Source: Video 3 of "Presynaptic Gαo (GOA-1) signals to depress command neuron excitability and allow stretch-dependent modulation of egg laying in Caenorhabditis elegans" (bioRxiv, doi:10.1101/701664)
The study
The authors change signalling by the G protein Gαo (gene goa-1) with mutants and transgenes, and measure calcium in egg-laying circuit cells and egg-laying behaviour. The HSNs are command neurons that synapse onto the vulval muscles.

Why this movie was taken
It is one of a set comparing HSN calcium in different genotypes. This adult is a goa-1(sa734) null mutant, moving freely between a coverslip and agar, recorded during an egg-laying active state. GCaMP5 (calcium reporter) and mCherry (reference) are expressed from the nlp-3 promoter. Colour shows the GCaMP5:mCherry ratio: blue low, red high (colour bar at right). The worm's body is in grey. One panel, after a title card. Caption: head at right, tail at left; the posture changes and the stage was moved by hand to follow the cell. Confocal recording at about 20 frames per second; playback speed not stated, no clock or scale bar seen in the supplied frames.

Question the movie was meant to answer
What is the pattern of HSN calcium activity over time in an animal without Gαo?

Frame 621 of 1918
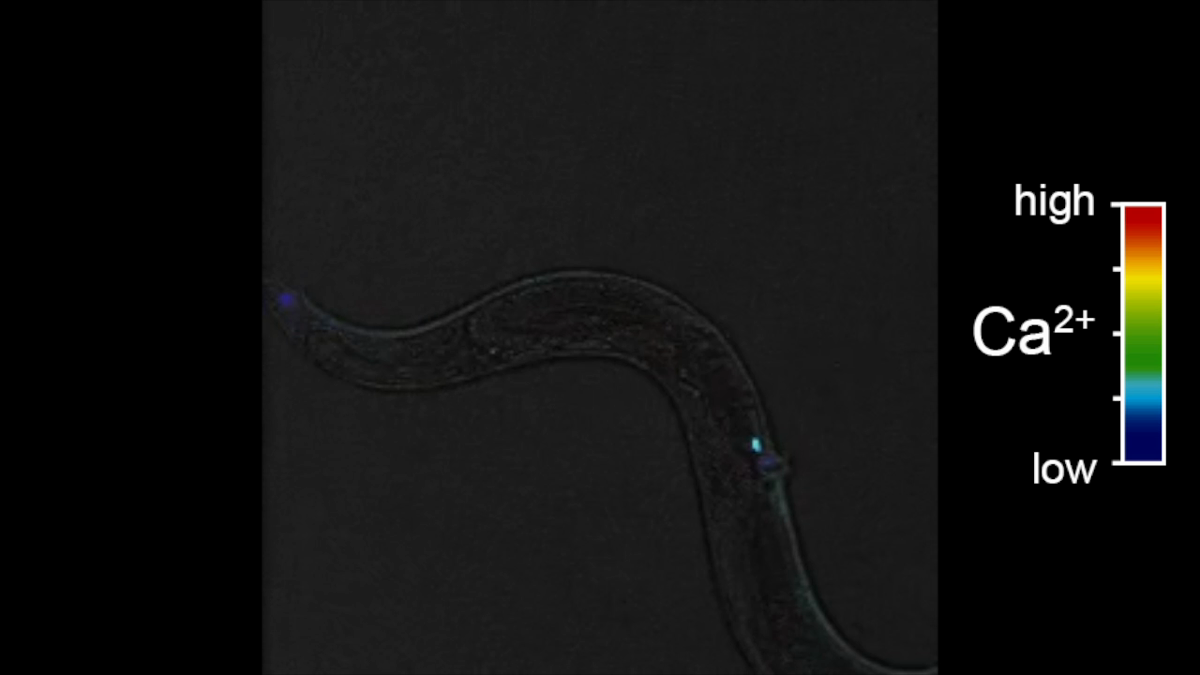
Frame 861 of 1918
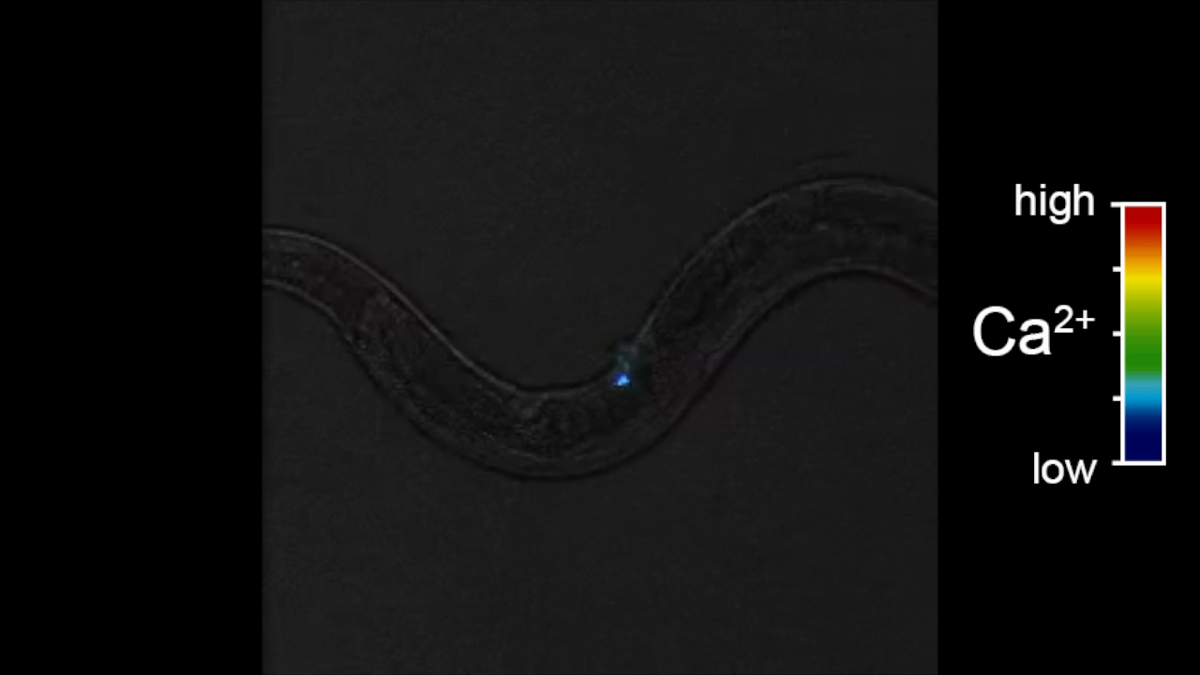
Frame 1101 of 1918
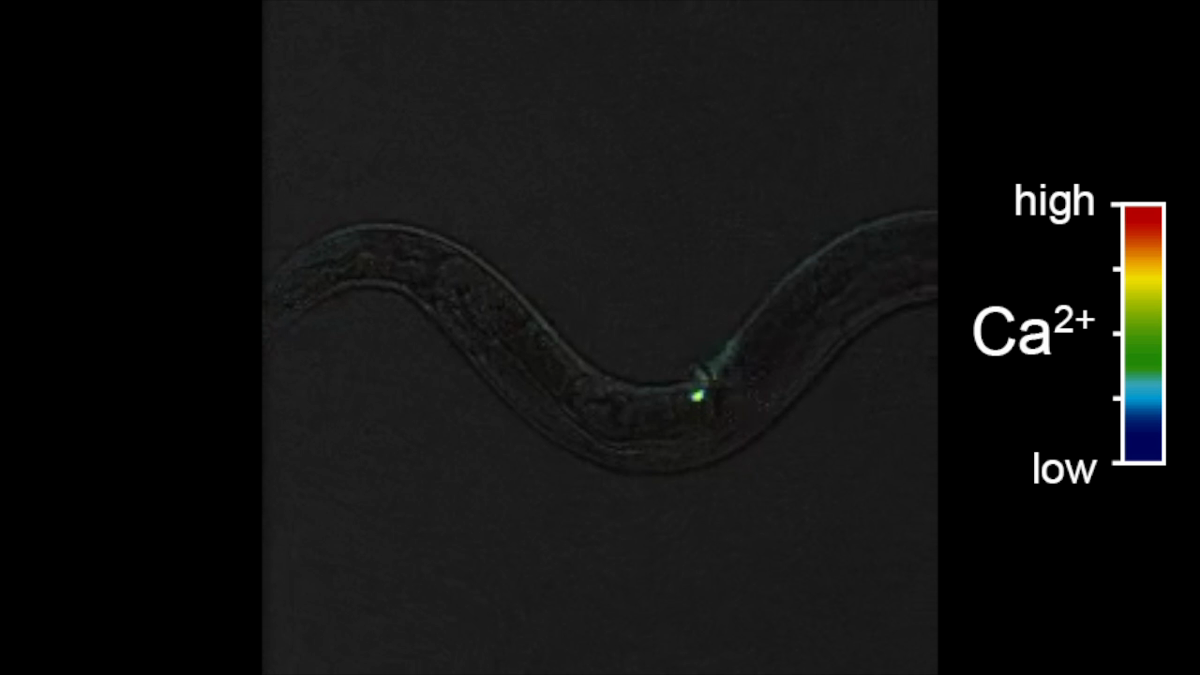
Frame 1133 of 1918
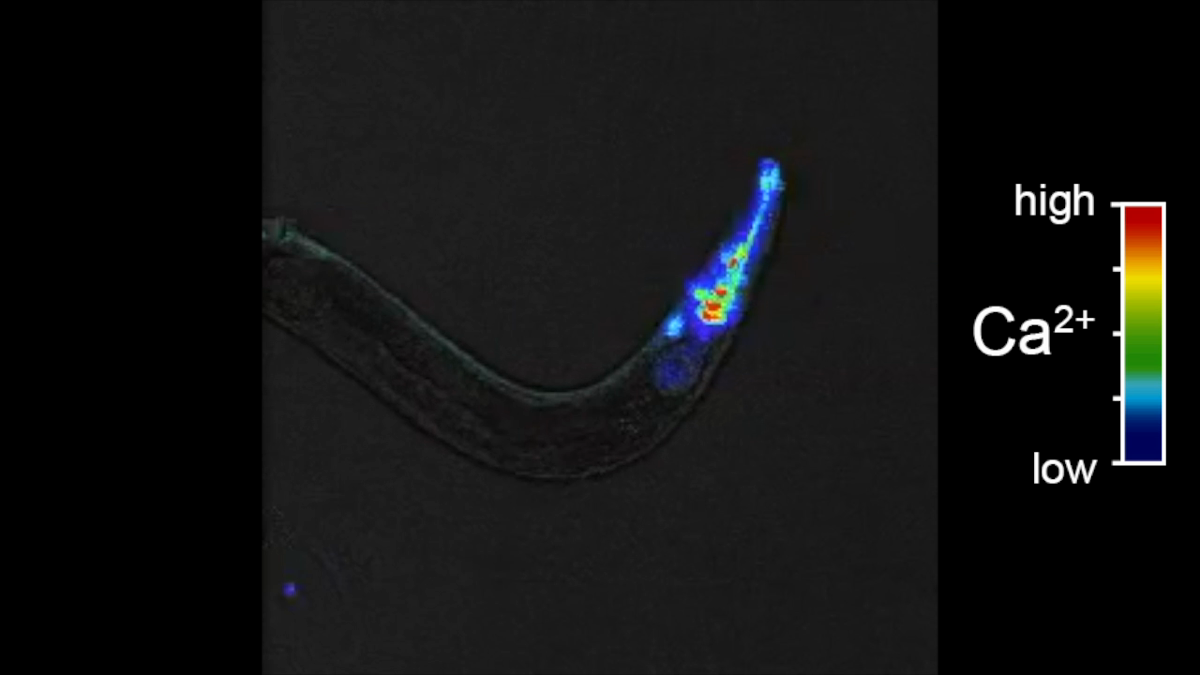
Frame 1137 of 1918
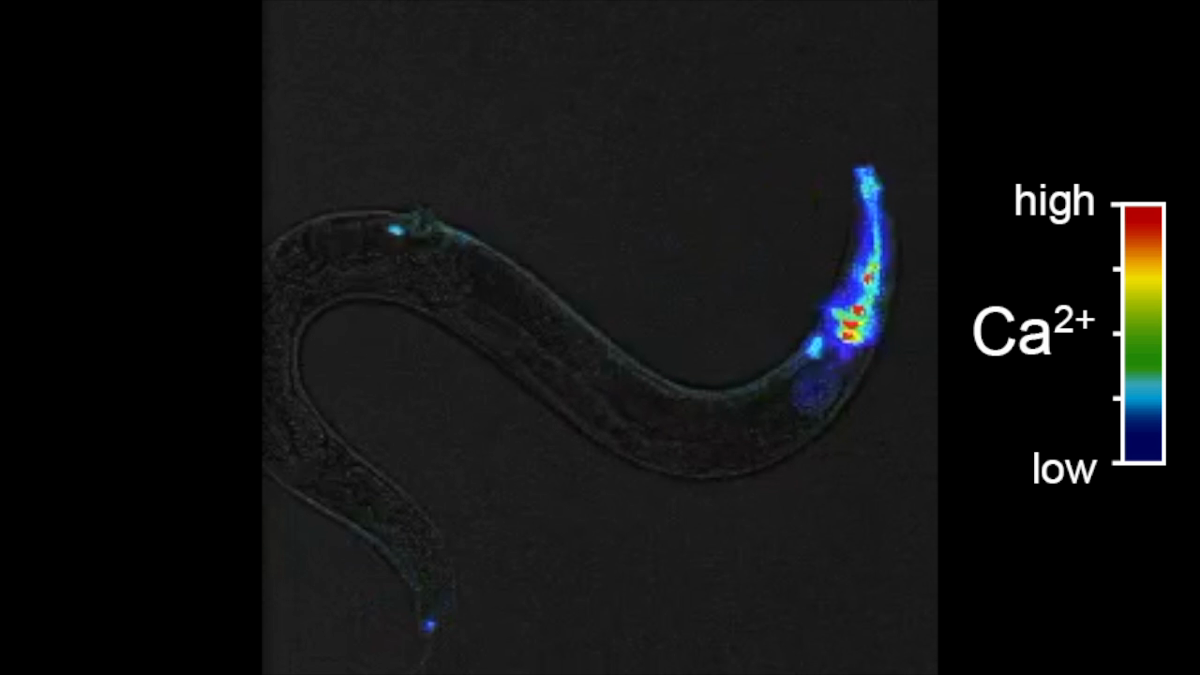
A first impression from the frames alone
HSN looks two-state late in each bout: it holds a shoulder near one level and then drops to rest. Seen: after its peak the soma settles near 0.33 of the scale three times, then falls to about 0.2 within a few frames (near 697, 1405-1409 and 1897). The sheets show it raised at 660, 1377 and 1862 and low at 715, 1425 and 1917. Clearance after firing stops should give a smooth decay, not a repeated hold and drop. Inference: HSN may sustain a plateau depolarisation or steady low-rate firing that ends all at once, an intermediate state that Gαo might normally destabilise. Main caution: the colour map changes steeply in hue around this level, so a gradual decline could look like a step, and the second shoulder sagged briefly before recovering.

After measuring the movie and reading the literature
Sudden HSN calcium drops: display and focus suspected
The egg-laying neuron's colour does fall quickly at the end of two of three bouts in one mutant worm, but the colour scale makes any decline look like a steady level, and a similar fall in another worm came with a change in image sharpness, so a two-state calcium signal is not shown.

HSN is the command neuron for egg laying. In this goa-1 null animal the first reader saw its calcium colour hold at one level late in each of three bouts, then fall to rest, and suggested a sustained depolarisation that ends all at once. First, the missing test: raw GCaMP5 and mCherry are not in the file, so no claim about calcium or voltage can be settled here.

The drops are partly real as displayed. I tracked the soma and converted its hue with the movie's colour bar. A step beats an exponential at 3 of 3 ends, and in raw hue 2 of 3 are fast, within neighbouring kept frames. Smooth decays carrying this movie's own noise almost never matched them, which counts against a pure noise account. A blind scan kept only the middle drop, could not test the last, and did not pass the first.

The steady hold and the fall to rest are weaker. The soma reads low at eight samples inside the first two shoulders and returns high after the first two drops. The shared level near 0.35 is what the colour bar would produce: many hues are packed just above 0.33, and nine degrees of hue cover 0.25-0.32. Readings are sparse in that gap in all three movies that cross it.

Fast drops are not unique to the null. In bar-read level they occur at 1 of 2 wild-type ends and 1 of 2 goa-1(n1134) ends; the wild-type one is smooth in raw hue, the n1134 one is also a step in hue in the blind scan. In that n1134 case the worm hardly moves, while soma, nearby process and ventral cord change colour together and image sharpness steps. That looks like a focus change; focus was adjusted by hand. The same sharpness measure shows no clear step at the null animal's drops, so focus or motion there is inference. Bend-phase tests were inconclusive. Head hue was steady through the last drop.

The paper plots sa734 traces with curved tails and no obvious hold-and-drop, at limited resolution, and discusses two-state activity across transients, not within tails. The nearest paper I opened describes HSN transients as decaying slowly.

Verdict: drops 3 of 3, fast in hue 2 of 3; common level largely a display effect; two-state HSN and a role for Gαo not supported.

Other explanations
1. Body-bend modulation of the ratio (about 15%). For: the sag at 1313-1325 precedes the drop at 1409 by about one bend cycle (period about 100 frames), and drops 1 and 2 fall near ventral relaxation (phases 163 and 156 degrees); weak raw correlation of hue residual with curvature, rho -0.18, p=0.001, ignoring autocorrelation. Against: circular-shift tests p=0.11, 0.066 (soma) and 0.24 (crossings); neurite 0.027, uncorrected; drop 3 at 64 degrees.
2. Real plateau or low-rate firing ending all at once (about 10%). For: 2 of 3 ends fast in hue, beyond noise; head hue steady at 228-229 through drop 3, so no whole-frame change. Against: flicker during holds, returns after drops, a fast bar-read drop in wild type, neurite not following soma (residual rho 0.05, p=0.35; neurite signal poor).
3. Fast calcium clearance without a plateau (about 10%): cannot be separated from 2.
4. Encoding or whole-frame display change (about 5%): unlikely at drop 3; drops 1 and 2 have no head in view to test.

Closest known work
PMC5142809 (Collins 2016; opened with word search), nearest: HSN GCaMP5/mCherry in freely moving worms, transients 'decayed slowly'; ratios used to correct movement and focus artefacts; HSN phasing said not to correlate with locomotion. Same cell and reporter; differs in genotype and in not treating tails in the passages read. Left as new: only a possible fast end of the tail in one sa734 animal, unproven.
PMC10081309 (opened with word search): discrete HSN peaks in bursts; no match for plateau or bistab.
PMC12002347 (abstract opening only): plateau potentials and their termination, in pharyngeal muscle.
PMC2887794 (abstract opening only): model of clustered egg laying.

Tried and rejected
First tracking attempts locked on the tail or used wrong anchors. Noise alone as the cause of the fast drops: rejected by surrogates. Colour averaging alone: too weak. Whole-frame display change: excluded at drop 3 only. Bend-phase locking: not established. Neurite as second reporter: too dim. Bright-field sharpness as a focus proxy: changes at the n1134 drop, not clearly at the sa734 drops; soma coloured area grows at those drops but depends on colour, so not used. My earlier claim that wild type and n1134 generally show the step was too wide: it is 1 of 2 ends each.

